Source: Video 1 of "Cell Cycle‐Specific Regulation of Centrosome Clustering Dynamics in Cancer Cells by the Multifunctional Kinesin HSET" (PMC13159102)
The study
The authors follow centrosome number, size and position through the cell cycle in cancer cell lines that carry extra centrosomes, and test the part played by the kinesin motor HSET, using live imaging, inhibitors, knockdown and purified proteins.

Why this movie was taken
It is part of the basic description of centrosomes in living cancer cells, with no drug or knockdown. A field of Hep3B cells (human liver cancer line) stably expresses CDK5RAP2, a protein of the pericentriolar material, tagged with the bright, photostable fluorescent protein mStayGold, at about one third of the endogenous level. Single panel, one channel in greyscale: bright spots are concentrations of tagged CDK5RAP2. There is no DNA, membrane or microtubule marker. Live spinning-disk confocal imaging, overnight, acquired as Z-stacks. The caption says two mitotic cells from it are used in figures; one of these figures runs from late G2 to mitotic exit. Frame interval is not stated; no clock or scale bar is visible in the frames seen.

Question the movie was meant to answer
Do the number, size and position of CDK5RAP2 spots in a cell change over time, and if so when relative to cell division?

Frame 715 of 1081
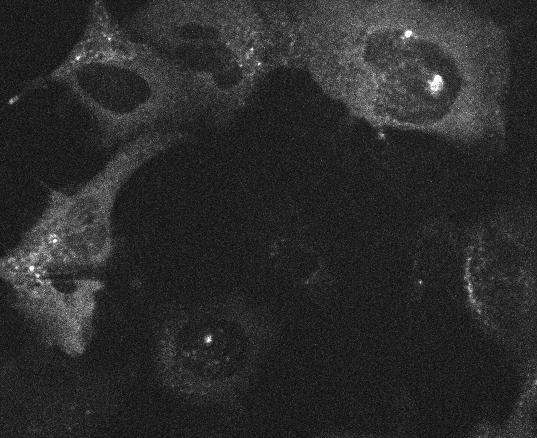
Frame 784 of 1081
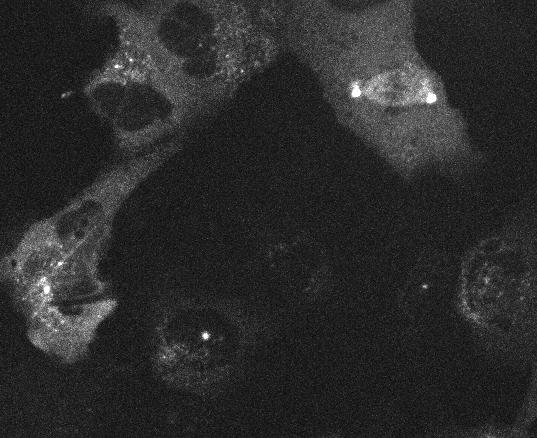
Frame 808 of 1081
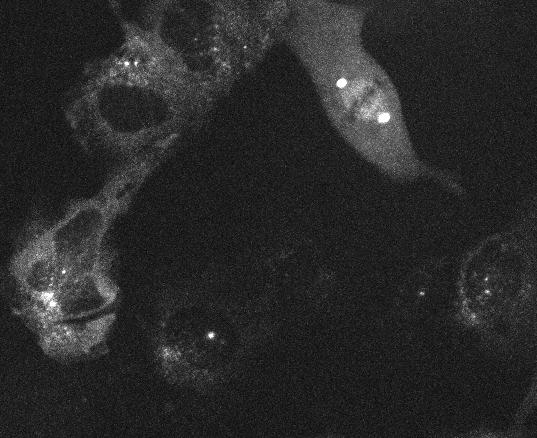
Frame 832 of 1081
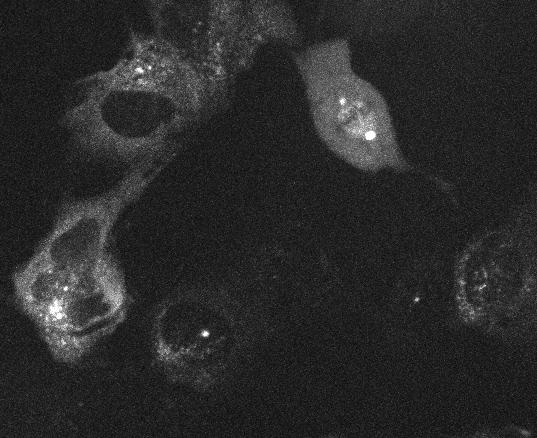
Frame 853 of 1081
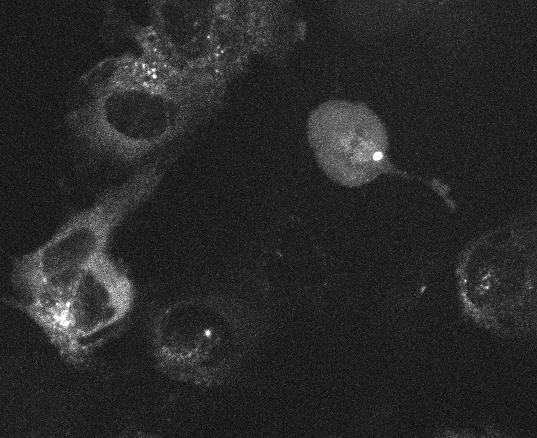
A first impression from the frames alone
A multi-lobed CDK5RAP2 mass becomes compact and round, and later spurs are drawn back in, like coalescing soft material. Seen: the swollen focus is irregular and lobed at 679-715, compact by 741, and at about 777-803 arms or spurs at the poles are absorbed and leave rounded foci. Inference: lobes could be several centrosomes clustered by motors, but joining followed by rounding is also what a viscous, condensate-like PCM would do. After anaphase the same material becomes irregular and breaks into puncta, so its cohesion may change with the cell cycle. The movie cannot separate motor clustering from material relaxation.

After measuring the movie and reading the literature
Lobed centrosome mass compacts; fusion is not shown
In one dividing liver cancer cell an irregular centrosome mass becomes round as the spindle forms, but the rounding is brief and reversible and the movie gives no sign that the lobes fuse into the core like soft material.

The tests that would decide this cannot be run here: uptake of lobes by the core is hidden by clipping at 255, and there is no z, centriole, microtubule or motor information. The claim kept is narrow: in this movie, compaction is seen and soft-material fusion is not shown.

As a cell enters mitosis its centrosomes gather pericentriolar material, and cancer cells must herd extra centrosomes into two poles. The right-hand cell's main focus (1 of 1) carries a granular tail at 703-727 and is compact by 735-741. Spurs at both poles (2 of 2) stand out at 775-783 and are gone by about 787-793. Figure 1I gives about one minute per frame.

Three measurements speak against passive rounding. The axis ratio falls to about 0.5 at 705 and 721, recovers by 731-739, and is 0.55 again at 751. Halo signal shrinks with no visible growth of the core at 3 of 3 poles in two cells. And in 1 HeLa cell two foci look like one round spot, then part again. One event speaks for coalescence: two small foci at the left cell's upper pole become one round focus and are not seen to part before anaphase.

In the main focus the tail points away from the direction of travel, mean cosine about -0.8 with whole-mass velocity, at every threshold tried. It does not generalise: the companion is weakly negative, three other tracks are near zero, one pole has a biased control and two tracks had too few points. It is a description of one focus, not a mechanism.

The paper already carries the biology. Foci cluster before and during mitosis and disassemble afterwards; the S2D legend mentions interphase clustering and splitting; Figure 6G,H shows the same sequence in HeLa; FRAP in this line finds about 70% of CDK5RAP2 immobile; overexpressed foci are irregular. The picture of S2D, probably this very cell, could not be displayed. Nearest outside work opened: purified CDK5RAP2 scaffolds cluster through HSET without complete fusion, and C. elegans PCM weakens at anaphase, which fits the reader's change in cohesion.

The best explanation (about 65%) is active gathering and maturation around moving centrosomes, with loose material that disperses. A drawn-out gel (15%), liquid coalescence (12%) and projection alone (8%) remain. The reader was right that the movie cannot identify the lobes; the comparison to coalescing soft material goes beyond it. Unclipped Z-stacks with centriole and microtubule markers would decide.

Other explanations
1. Liquid-like coalescence with surface-tension rounding (about 12%). For: lobed then round; the left cell's upper pole goes from two foci to one round one (1 event). Against: repeated re-elongation, no visible core gain, joining that reverses in 1 HeLa cell, the paper's FRAP in this line (about 30% recovery, 70% immobile), and irregular, non-spherical foci in Figure 5B, G, H. FRAP cell-cycle stage is not known to match late G2, so it does not close the question.

2. Gel-like or plastic PCM drawn out behind a moving centrosome and later retracted (about 15%). For: tail opposite to motion in 1 focus; low exchange. Against: granular tail; no relation at 3 other tracks (left-cell main, left-cell lower pole, right pole).

3. Projection, rotation or focus change alone (about 8%, and probably contributes). For: spindle turns and cell rounds at 773-800; HeLa two-one-two example. Against: tail-motion relation is continuous over 700-727. No z data, so it cannot be excluded.

4. Display clipping or noise alone: rejected for lobes, which persist at several thresholds; clipping does exaggerate the roundness of bright foci.

5. Tracker hopping between lobes: valid against a check, answered by whole-mass velocity.

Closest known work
Nearest, opened: PMC13159102 (source). Same movie, mitotic clustering, clustering and splitting, exit declustering, low exchange. Left as new: only the tail direction and non-monotonic shape of one focus.

PMC7147112 (opened, passages): C. elegans PCM is strong and spherical to metaphase, then weak, deformed and fractured by microtubule forces after anaphase onset. Same: compact before, irregular after, so the cell-cycle change in cohesion is established in another species. Differs: direct mechanical tests, normal centrosome number.

PMC12273628 (opened, passages): purified CDK5RAP2 scaffolds cluster through HSET and microtubule bridges without complete motor-mediated fusion and without change in aspect ratio. Same components; in vitro.

Search results only, not opened: PMC4802056 (CEP215-HSET drives clustering), PMC9307276 (dynein and self-clustering make a compact MTOC without centrioles), PMC12677620 (PLK-1 tunes SPD-5 viscoelasticity).

Five searches found no CDK5RAP2 tail opposite to centrosome motion; this is not proof of absence.

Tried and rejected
Generality of the tail: a check repeated the whole-mass test on 7 other tracks. Left-cell main focus -0.01 (n=10), left-cell lower pole +0.11 (n=27), right pole -0.07 (n=13): no relation. The first of these is still below its shifted controls (mean 0.50), which shows the shift null is biased on short, directed paths and should not be read as a p-value. Left pole -0.88 but null -0.49. Companion -0.48 (n=12); by the earlier method -0.52 (n=10), not significant. Bottom cell: too few in both tracks (-0.04, n=7, by the earlier method). Main focus at 673-699, before it moves: too few points.

A check's strict version dropped steps over 5 px and left n of at most 8 for the main focus (cosine +0.13 to -0.35); it did not support the tail, but it discards the fast moves. A synthetic round spot on the same path gave no false tail (offset 0.15 px against 1.32 px).

Total signal conservation: not testable because of clipping. Z motion: not testable. Centriole content, HSET or microtubule dependence: not testable in this movie. Figure S2D image: not viewable.

